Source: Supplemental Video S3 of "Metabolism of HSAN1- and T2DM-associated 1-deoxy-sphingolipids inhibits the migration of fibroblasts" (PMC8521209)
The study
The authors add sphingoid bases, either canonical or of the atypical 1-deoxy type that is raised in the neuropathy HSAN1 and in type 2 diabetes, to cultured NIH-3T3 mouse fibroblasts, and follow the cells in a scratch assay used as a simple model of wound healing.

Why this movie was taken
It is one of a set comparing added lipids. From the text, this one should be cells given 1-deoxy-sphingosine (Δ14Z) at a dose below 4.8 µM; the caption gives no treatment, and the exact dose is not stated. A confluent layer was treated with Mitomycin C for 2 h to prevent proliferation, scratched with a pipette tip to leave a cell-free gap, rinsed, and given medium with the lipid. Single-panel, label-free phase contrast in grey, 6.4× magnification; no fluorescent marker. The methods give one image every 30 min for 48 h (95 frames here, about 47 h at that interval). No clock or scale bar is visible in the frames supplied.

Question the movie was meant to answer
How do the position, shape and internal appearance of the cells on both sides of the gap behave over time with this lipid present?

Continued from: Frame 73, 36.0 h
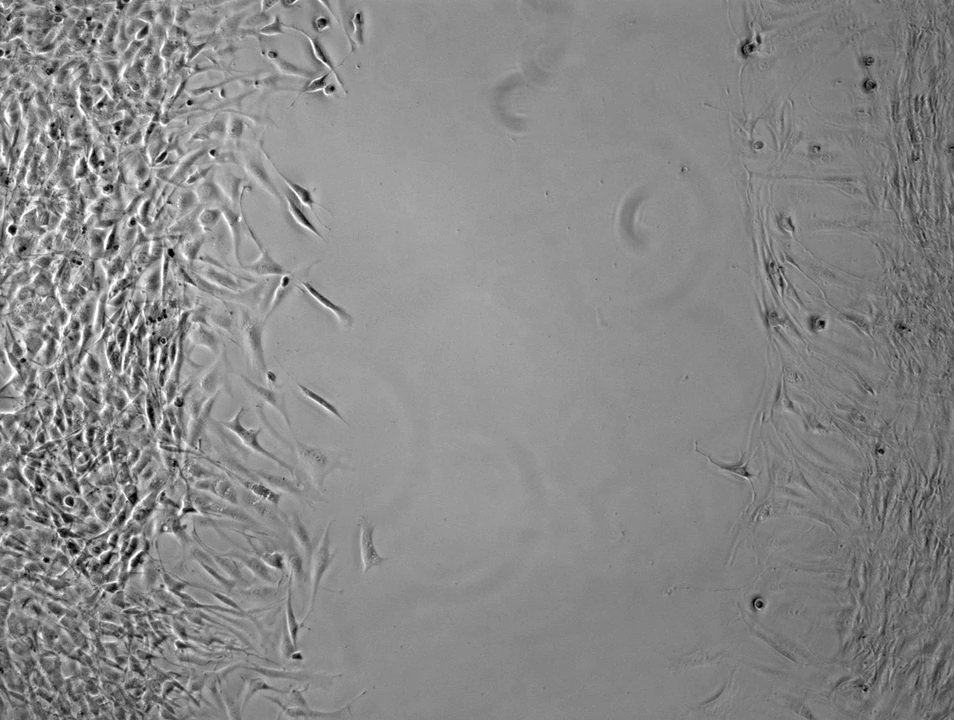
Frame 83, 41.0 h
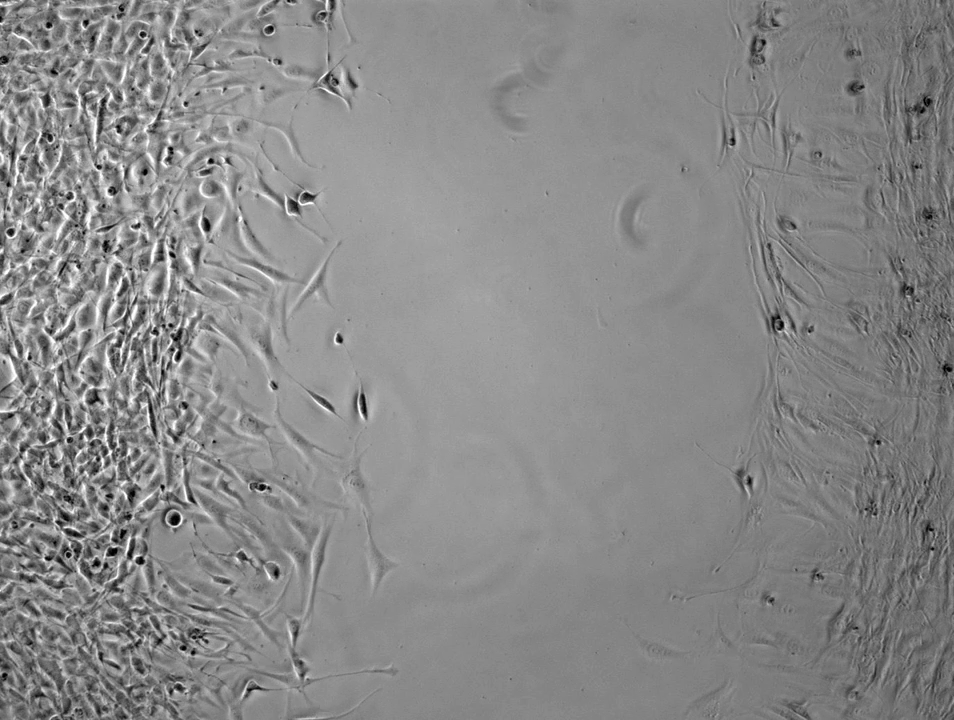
The front is still limited by failed detachment and contraction: fibroblasts pull hard, but little of the movement becomes closure. The long spindle above the lower scouts turns by 38.5 h and crawls along the margin, and the round dark body follows it on a thin thread. The spindle is probably towing a weakly attached, possibly dying cell.

An upper cell ventures into the gap until about 40 h, then recoils to its neighbours by 41 h, leaving a retraction fibre. Above the pocket, a cell fans out at 37 h, then contracts with its neighbour into compact bodies. Their thin fibres suggest myosin-driven tension outlasting front adhesion.

Small gains continue: the lower left scout and the flat granular cell edge forward, and flat lamellae enter at the lower right, while the right leader contracts. Dark bodies multiply inside the right sheet. A lower left-sheet cell darkens at 38.5 h, rounds by 39 h and stays a smooth, bright-rimmed sphere through 41 h; this could be attachment loss or an arrested mitosis, as no division is visible. The lipid's share remains unproven.

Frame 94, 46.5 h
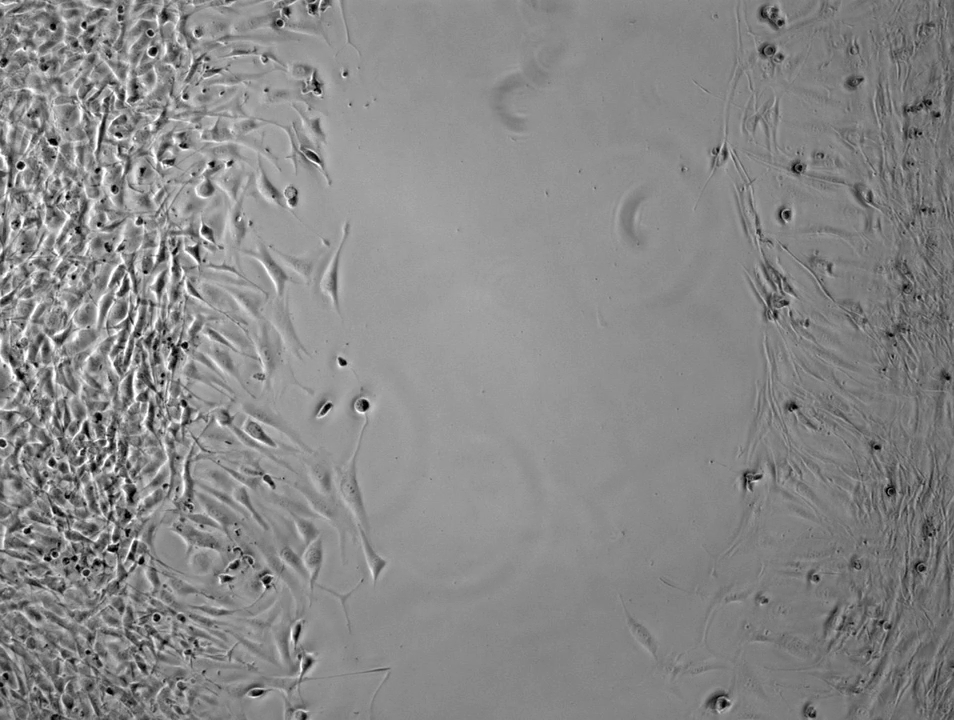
The fibroblasts finish with local rearrangement and little closure, because rounding and recoil still cancel protrusion. The towing spindle contracts by 42 h and its neighbour by 43 h. Both lose their long, adherent shape, though the neighbour is irregular again by 46.5 h, so it is not simply inert.

The two compact cells above the pocket diverge. One leaves by 43 h, re-elongates and rejoins the upper margin cells, so contraction can be reversed. The other stays compact, then turns ragged and granular from 45.5 h, more like blebbing and death, though phase contrast cannot prove it.

In the lower left sheet, the smooth round cell abruptly becomes two unequal, beaded bodies at 42.5–43 h. They are joined by a waist at 43.5 h, merge into one elongated cell at 44 h and flatten by 45 h. That sequence fits a failed division, escaping Mitomycin C but not completing cytokinesis, or violent blebbing followed by respreading; without labelled DNA I cannot choose. Nearby, several cells draw up into a cluster of dark, knobbly bodies on thin fibres from about 42 h, so contraction also strikes behind the front.

At the lower right, a flat cell holds its position while new round bodies appear behind and below it. About half the original gap remains open; without a control, the lipid's share is unproven.

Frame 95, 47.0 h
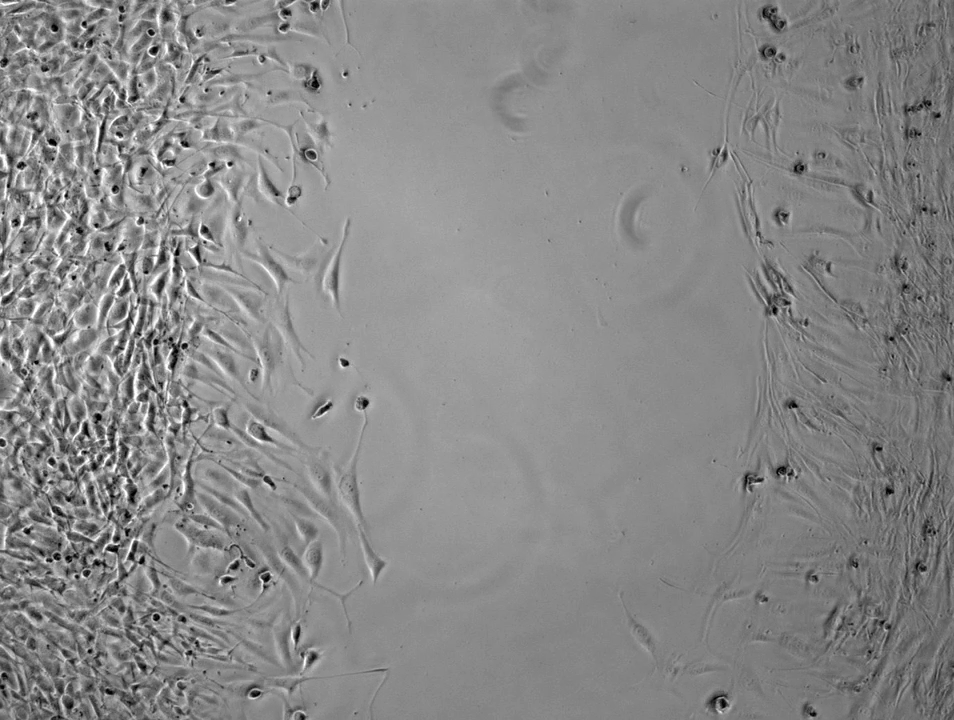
The fibroblasts end the movie still losing attachment faster than they gain ground: neither front advances in this last half hour, but new cells round up on both. At the upper left margin, a spindle contracts into a bright-rimmed oval while a thin tail stays stuck along its former axis. This fits actomyosin contraction outrunning adhesion release. On the right front, a dark round body appears beside one already there. Mitosis remains a less likely reading under Mitomycin C, and with no later frame neither cell's fate can be known.

Bodies that rounded earlier look worse. The one at the tip of a long granular left cell shrinks and roughens, and one in the right sheet loses its smooth outline, as expected of dying cells, though unproven here.

The free left spindle stays spread, barely moving, and granular cells remain attached. Much of the gap is still open; blame cannot be divided between lipid and Mitomycin C without controls.

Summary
Fibroblasts close a scratch by extending actin-rich lamellipodia, gripping the substrate, pulling with myosin and releasing the rear; this is known from other work, as no molecule is labelled here. With Mitomycin C present, gains should come mainly from migration and spreading. The margin cells lagged at first, put out thin sheets from about 1–3 h and sharpened them into separate fans by 6.5 h. Cell bodies followed by 10 h, and single cells broke free between 10.5 and 14 h. Bright granules appeared around nuclei in flattened margin cells from about 6 h and were coarse and vacuole-like in some by 18.5 h. By 22.5 h both fronts were loose networks of elongated cells with a few scouts ahead. From about 24–26.5 h, leaders stalled, turned along the margin, recoiled or rounded, while dark round bodies multiplied in both sheets. Later gains were small. At 47 h roughly half the original width between leading cells was still open, and the dense sheets behind had advanced much less.

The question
Partly answered. Position: the fronts advance mostly before about 26.5 h, when some 60% of the starting width is left, then slow to about half by 47 h. Shape: cells change from packed polygons to fans (6.5 h), then to spindles and branched cells (22.5 h), with increasing rounding and ragged contraction (36 and 47 h). Interior: granules show from 6 h, are plain by 10 h and resemble coarse vacuoles by 18.5 h in some cells but not all; poor focus limits this on the right. Cells given this lipid can therefore polarise and migrate. One companion movie of the set (S1), whose treatment is not stated in what I have, reaches a similar gap at 26.5 h and also fails to close by 47 h, but its front keeps advancing, its sheets stay fuller, and round dark bodies and coarse inclusions are rare. So an open gap alone is not a lipid signature; late rounding and inclusions are better candidates. A single movie of each, with S1 not identified as a vehicle control, cannot prove cause. In other work, saturated 1-deoxysphinganine slowed scratch closure and raised an autophagy marker in myoblasts [PMC8739520], whereas the Δ14Z base was the less toxic form in HeLa cells [PMC12749609].

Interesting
1. Granular cells often keep crawling, and some cells round with few granules, yet granular cells also rounded by 24.5 and 33.5 h. Vesicle build-up and attachment loss may be separate processes. Low to moderate confidence. Test with lipid-droplet, lysosome and caspase reporters, scoring each cell over time.

2. Rear release often fails: cells tow bodies on threads (41 h), recoil, or leave retraction fibres (26 and 47 h). Contraction may outpace adhesion turnover. Sure of the behaviour, unsure of the cause; it may be ordinary for isolated fibroblasts. Test with paxillin-GFP, and with low-dose blebbistatin, against vehicle.

3. The concave, heaped stretch lagged as a smooth arc while its flanks advanced, and cells filled the pocket from the sides by 36 h. An actomyosin cable may suppress protrusion there, though folded or damaged cells could do the same. Low confidence. Test by imaging actin and phospho-myosin, and by laser-cutting the arc: recoil followed by new protrusion would support tension.

